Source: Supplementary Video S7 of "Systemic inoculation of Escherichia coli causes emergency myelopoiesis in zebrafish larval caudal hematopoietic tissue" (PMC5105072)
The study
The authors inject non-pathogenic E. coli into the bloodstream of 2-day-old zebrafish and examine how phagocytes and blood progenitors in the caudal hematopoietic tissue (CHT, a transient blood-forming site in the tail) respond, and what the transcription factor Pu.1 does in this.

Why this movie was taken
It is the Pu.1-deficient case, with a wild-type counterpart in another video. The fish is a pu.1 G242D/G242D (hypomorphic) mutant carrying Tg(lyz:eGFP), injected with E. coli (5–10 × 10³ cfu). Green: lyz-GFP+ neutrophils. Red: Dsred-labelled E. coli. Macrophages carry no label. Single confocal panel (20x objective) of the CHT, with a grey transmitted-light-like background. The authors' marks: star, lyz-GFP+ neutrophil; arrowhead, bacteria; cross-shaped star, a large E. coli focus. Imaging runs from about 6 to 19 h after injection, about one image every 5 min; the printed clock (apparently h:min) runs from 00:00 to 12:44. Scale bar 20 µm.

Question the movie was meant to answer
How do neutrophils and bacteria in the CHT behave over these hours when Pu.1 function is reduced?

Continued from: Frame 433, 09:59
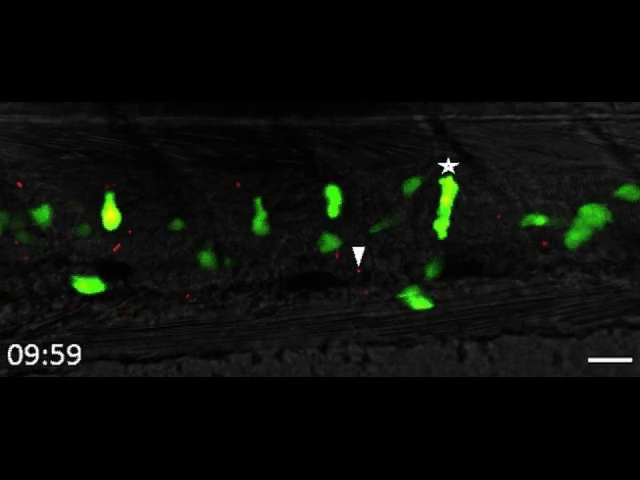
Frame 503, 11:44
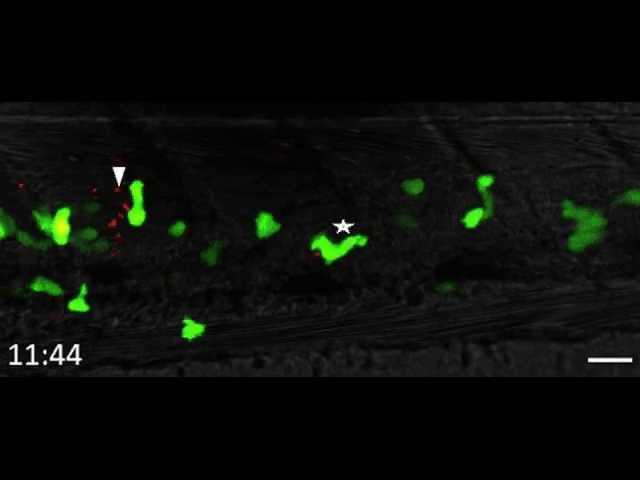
Bacteria reappear in quantity, so the scarcity I noted by 09:59 was not lasting clearance. Between 10:44 and the next image at 10:49, a scattered cluster of Dsred specks, about 30 µm from end to end, appears fully formed beside a bright neutrophil where only a few specks and the rod had been. Five minutes is too short for growth. A loaded, unlabelled macrophage may have arrived or burst, or bacteria may have come into focus; release by the neutrophil is a weaker guess. The cluster then thins, losing about two-thirds of its bright area by 11:39, through dispersal, killing or defocus. The neutrophil overlaps the cluster's edge at 11:09 and 11:24, and a second bright one visits at 11:39, yet many specks remain at 11:44.

The starred neutrophil, arched at 10:14, stretches to about 35 µm by 10:44. Its rear then follows its front ventrally, a crawl of about 0.5 µm/min, leaving its dim neighbour behind. At 11:44 it is V-shaped and touches a bacterial speck. Its mixed core had vanished by 10:29, so it does not prove uptake. Brief dorsal Dsred streaks may be circulating bacteria.

Dim, stationary lyz-GFP+ cells now roughly double again, to about 15 per image, many brightening in place over an hour or more near the speck cluster. New neutrophils turning on lyz in this blood-forming niche would look like this, but the resident group at the far end fades meanwhile, so a slow tilt of the tissue through the focal plane could contribute.

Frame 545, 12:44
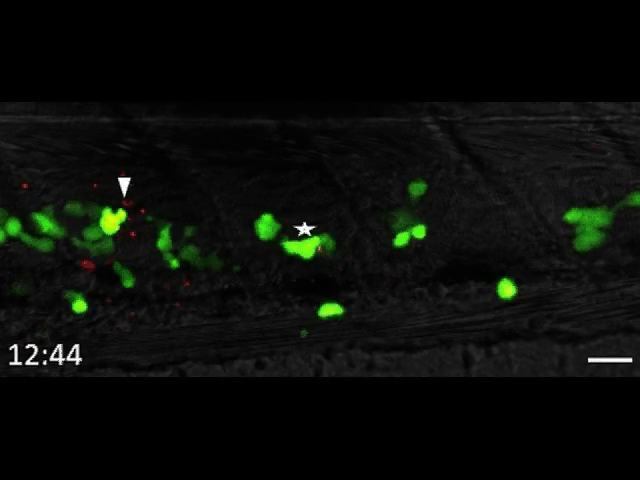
About 19 h after injection, bacteria still persist in the Pu.1-hypomorph's CHT while motile neutrophils keep engaging them. A bright neutrophil moves onto the arrowhead's speck cluster at 11:49, and most bright specks under it vanish from view by 11:54. From 11:54 to 12:09 it shows small off-centre spots of mixed signal, one of the better candidates for partial uptake, although simple covering would look similar. It reaches a thin process across the cluster at 12:14, then a cell rounds up beside it. The strong mixed core from 12:24 to 12:44 is weaker evidence: it follows GFP brightness, and a bright neutrophil away from the cluster shows the same at 12:19, so bleed-through is likely. Several specks stay untouched.

The starred neutrophil crawls about 15 µm toward the arrowhead, shortens and stops by 12:24. The speck it touched at 11:44 apparently reappears in the same place from 12:14, now at its rear, so the cell passed over it without taking it up.

Dim, stationary lyz-GFP+ cells remain crowded near the cluster, none clearly taking up bacteria; new maturing neutrophils are possible, but so is a shift in depth. A rod seen only at 12:14, a Dsred body at 12:44 and brief dorsal streaks suggest bacteria still moving or circulating. Recruitment thus works, but containment looks incomplete; attributing this to Pu.1 requires the wild type.

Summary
In the CHT, phagocytes move along vessels and stroma while bacteria circulate, attach or sit inside host cells. About 6 h after injection (00:00), the Pu.1 hypomorph has a dozen or so lyz-GFP+ neutrophils among many E. coli specks and compact deposits. The neutrophils crawl at up to a few µm/min, gather and separate within minutes. They meet the large E. coli focus repeatedly from 00:24, and most persistently between 01:19 and 02:44, but it re-emerges after being covered. The focus keeps travelling along the tail and crosses the edge of the field around 02:54–03:04, without shown clearance. From 03:29 to 06:49, neutrophils swarm at smaller deposits, leave and return while the deposits persist. These fade by 08:24, through killing, movement or defocus, and the long-held rod bends and shrinks against a neutrophil before vanishing at 08:14. Bacteria become scarce by 09:59, then a speck cluster appears within one 5-min step at 10:49. One neutrophil may take up part of it at 11:54–12:09. From about 08:40, dim, stationary lyz-GFP+ cells rise from about 4 to about 15 per image, probably maturing neutrophils, a slow tilt of the tissue, or both. At the end, fewer bacteria are visible than at 00:00, but specks remain.

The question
The movie answers this partly. With reduced Pu.1 function, neutrophils remain motile and repeatedly contact bacteria, but most encounters are brief and leave visible bacteria behind: the large focus is touched at 01:19 and exposed again by 02:44, and deposits stand beside neutrophils at 05:34. Mixed signal in bright neutrophils mostly follows GFP brightness, as bleed-through would, so clear bacterial cargo is rare. In another movie of this study with similar lyz-GFP+ cells, perhaps the wild type, Dsred independent of GFP is common inside cells; that fits a weaker uptake here, but genotype and display settings are unconfirmed. Neutrophil shortage is not the obvious cause: this allele is reported to have excess neutrophils (PMC9288432). Bacteria persist at 12:44. Some stay in place for hours, while others travel, appear or vanish. Killing, and the share taken by unlabelled macrophages, remain unresolved in one plane, and bacterial growth cannot be measured.

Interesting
1. Neutrophil swarms dissolve while their bacterial target remains (00:49–01:19, 04:24–06:49). Recruiting signals may decay, or uptake may fail. I am confident of the dispersal, not its cause. In zebrafish wounds, swarms are driven by calcium alarms and LTB4 (PMC7372224), so image in 3D with a calcium or LTB4-pathway reporter, and block LTB4 signalling.

2. Rod-like bacterial bodies about 10 µm long resist capture; one pivots for hours beside neutrophils (01:19, 03:04, 05:34) and changes shape only at 07:59–08:09, against a neutrophil. They could be filamentous E. coli or chains, too long for easy engulfment. Persistence until 07:54 is fairly certain; filamentation and final capture are guesses. Use high-resolution membrane and septum labelling, and compare a strain unable to filament (*sulA* mutant, if SOS-driven).

3. The large focus moves about 25 µm between 00:29 and 00:44 without an overlapping neutrophil, and a speck cluster appears in one step at 10:49. Loaded macrophages may carry and release bacteria. Movement is well supported; its carrier is unknown. Add mpeg1 and vessel reporters with a pH-sensitive bacterial label, then deplete macrophages.

